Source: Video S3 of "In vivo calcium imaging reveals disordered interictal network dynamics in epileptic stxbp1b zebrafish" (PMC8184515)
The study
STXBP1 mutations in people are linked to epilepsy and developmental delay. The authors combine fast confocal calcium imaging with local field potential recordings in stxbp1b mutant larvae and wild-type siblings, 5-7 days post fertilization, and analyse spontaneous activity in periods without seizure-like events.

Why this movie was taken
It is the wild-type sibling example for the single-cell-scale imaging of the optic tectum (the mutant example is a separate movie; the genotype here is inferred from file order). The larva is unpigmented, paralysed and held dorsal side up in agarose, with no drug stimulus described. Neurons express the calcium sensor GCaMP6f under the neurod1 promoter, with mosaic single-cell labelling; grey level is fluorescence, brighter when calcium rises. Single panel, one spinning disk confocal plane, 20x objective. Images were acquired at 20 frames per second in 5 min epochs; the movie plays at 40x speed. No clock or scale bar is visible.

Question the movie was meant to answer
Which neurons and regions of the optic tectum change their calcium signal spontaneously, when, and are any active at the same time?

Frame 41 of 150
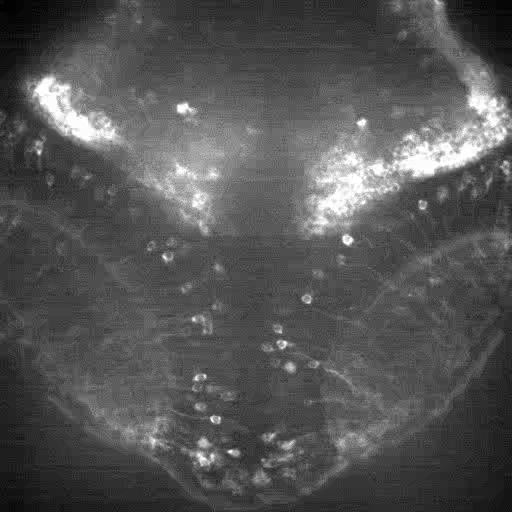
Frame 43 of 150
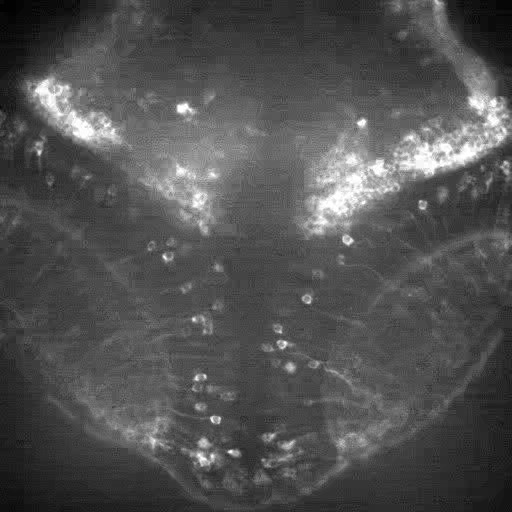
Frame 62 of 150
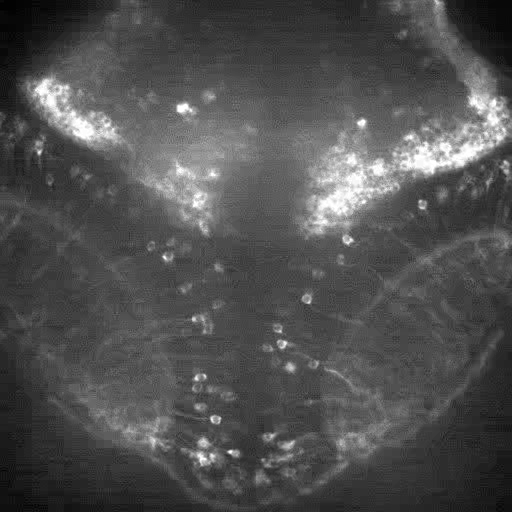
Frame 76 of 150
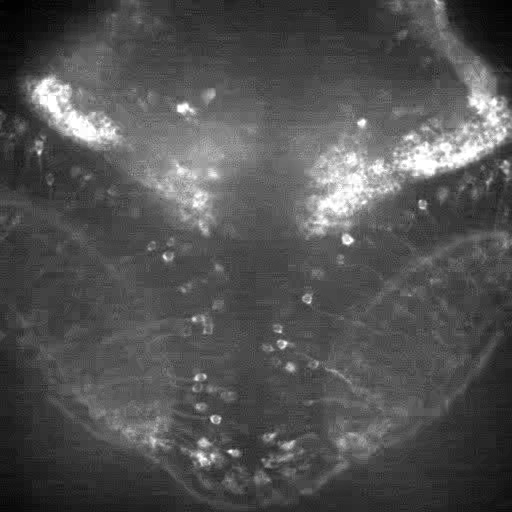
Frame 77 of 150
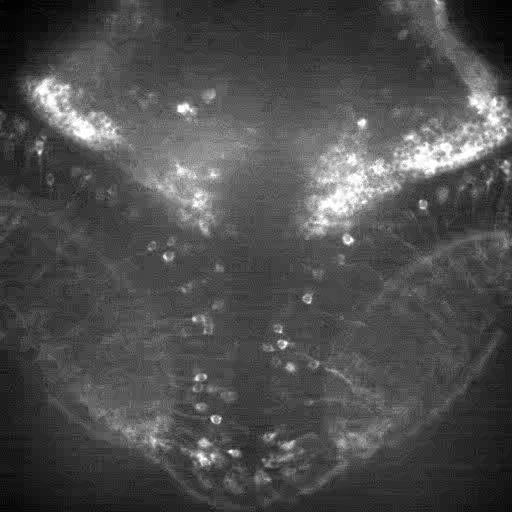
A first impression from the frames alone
Shared granule events are concentrated caudolaterally on both sides, with a hot spot at the root of the hindbrain band. In frames 41, 89, 131 and 139 the lateral parts of both arms gain roughly 5-10%, while measured medial groups gain about 2% or less. In the close-ups of frames 131 and 139 the corner where the brighter arm meets the hindbrain band turns into a compact bright patch, then returns to ring-shaped somata one frame later. From established anatomy, caudolateral granule cells (eminentia granularis) belong to the vestibulolateral part of the cerebellum and send parallel fibres into the hindbrain crest. The events could therefore be a bilateral vestibular, lateral line or motor-copy volley rather than a whole-cerebellum event. That assignment is inference. Near-saturation of medial cells could also hide their rise.

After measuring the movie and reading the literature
Both outer cerebellum corners flash together, middle stays quiet
In four movies of unstimulated, paralysed zebrafish larvae, the outermost granule-cell clusters on the left and right of the cerebellum brightened together in 29 brief episodes while the granule cells nearer the midline changed far less; what drives this was not tested.

What drives the events, and exactly which cerebellar lobe they occupy, cannot be tested in these files: there is no motor recording, no stimulus and no brain atlas. What can be seen is clear.

In a paralysed, unstimulated zebrafish larva, granule cells at the two outer corners of the cerebellum brighten together in short bursts, while cells nearer the midline change little. The first reader listed four frames; I count 16 joint frames in 13 episodes. The whole movie flickers, so brightness was corrected with tissue outside the granule layer. At the listed events, equally bright cells rose about 15% in the left corner and 10% in the right, against 1.5-1.8% medially. Medial saturation is not the reason: dim medial pixels rose about 1%, and an artificial 15% rise was recovered almost fully. Motion and focus do not follow the signal. Row noise shared by both corners does not explain it: midline tissue in the same rows changed by about 1 grey level against 13-17.

The pattern repeats in all three other movies, two mutant and one normal. Over the four movies there are 29 episodes; in 40 of 40 joint frames the weaker corner exceeded the stronger medial group, and in 39 by more than twofold. Left-right correlations are 0.78 to 0.96. These frames were chosen for bright corners, which favours that comparison, and the two low-magnification movies give only five episodes.

Some measurements limit the claim. Single-sided crossings occur in every movie, medial cells follow weakly, and one mutant event coincides with a tectal cascade, although the correlation survives without it. Left and right crest regions at low magnification also correlate, so correlation alone is not specific there.

The position fits the eminentia granularis, whose axons run to both sides and then to the hindbrain crest (PMC4599943). That name is inference. The expected crest wave was not seen. Motor, vestibular, lateral-line or state-related drive all remain open.

The source paper analyses the tectum. Its Figure 7 summed-activity images show hot lateral cerebellar corners, apparently in these same fish, with neither timing nor comment; Figure 6 is tectal. The nearest paper opened reports stimulus-independent bursts in cerebellum and medulla (PMC13541626); what remains new is the paired lateral location. Knogler et al. 2017 could not be read and may already cover a motor version. This is a repeated, modest new case of known spontaneous cerebellar activity.

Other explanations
1) Saturation hides equal medial rises: rejected by dim medial pixels and injected signal; 0.02. 2) Flicker or horizontal row noise, which both corners could share as they lie in overlapping rows: at joint frames the same-row midline strip changes 0.9-1.1 grey (main), 0.9 (5x WT), -0.4 to -0.5 (5x mutant) and 1.8-1.9 (20x mutant), against 10-21 grey at the corners; r stays 0.75-0.95 after row subtraction; 0.02. A caution: the 5x crest ROIs also correlate left-right (0.76 and 0.60; 0.73 and 0.68 row-corrected) without corner events, so correlation alone at 5x is not specific. 3) Motion, focus, compression: shifts and sharpness do not follow the signal, though compression blocks the hot spot, so its outline is not cell-accurate; 0.03. 4) Light scatter: cannot make two separated peaks, but may make the halo and part of the weak medial rise; 0.03 as the whole cause. 5) Tectal cascade spill: the largest 5x-mutant event (81-82) coincides with a right tectal cascade, but the corners fall while the tectum decays slowly, and r=0.76 without it; 5x-WT corner episodes (39, 45, 56) are apart from the main tectal one (80-82); 0.03. 6) Epileptic origin: not required, since both WT movies show it; rates between genotypes were not compared statistically. 7) Parallel-fibre volley down the crest: not supported; 5x crest +0.8 to +1.4% (WT), -0.9 to -1.8% (mutant) at joint events, band fades at 20x. Low sensitivity, so not disproved.

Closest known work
Nearest opened: PMC13541626 (keyword passages), larval zebrafish voltage imaging with a stimulus-independent bursting group in cerebellum and medulla, behaviour not measured. Same: spontaneous shared cerebellar bursts. Left as new: lateral granule corners, left-right pairing, weak medial participation. PMC5701187 (opened): granule imaging in optokinesis; EG and lobus caudalis not reliably labelled, left for future work. PMC11255392 (opened): visual granule responses; cites Knogler et al. 2017 (sensorimotor granule representations), which search did not return and I did not read; it may already hold a motor version of this result. PMC4599943 and PMC10368569 (opened): anatomy and vestibular assignment of the caudolateral lobes. PMC11839093 (opened): single-neuromast stimulation activated few, ipsilateral cerebellar neurons, unlike these bilateral events. PMC3674334 (opened): fictive navigation; cerebellar cortex lateralised in turning.

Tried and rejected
Raw traces gave apparent whole-brain rises at the event frames; in tectal and midline areas these were flicker. Equal medial rise hidden by saturation: rejected. Motion and focus: rejected. Shared row noise: tested with same-row midline subtraction, rejected. Completely silent medial cells: rejected; they follow weakly. Strictly bilateral events: narrowed; one-sided crossings are in all four movies (5 left and 3 right frames in main; 1 and 2 in 5x WT; 3 and 1 in 5x mutant; 1 and 0 in 20x mutant). Propagation down the crest: not found. Left-right delay: none resolvable. Mutant-only effect: rejected. Link to swimming: not testable here.

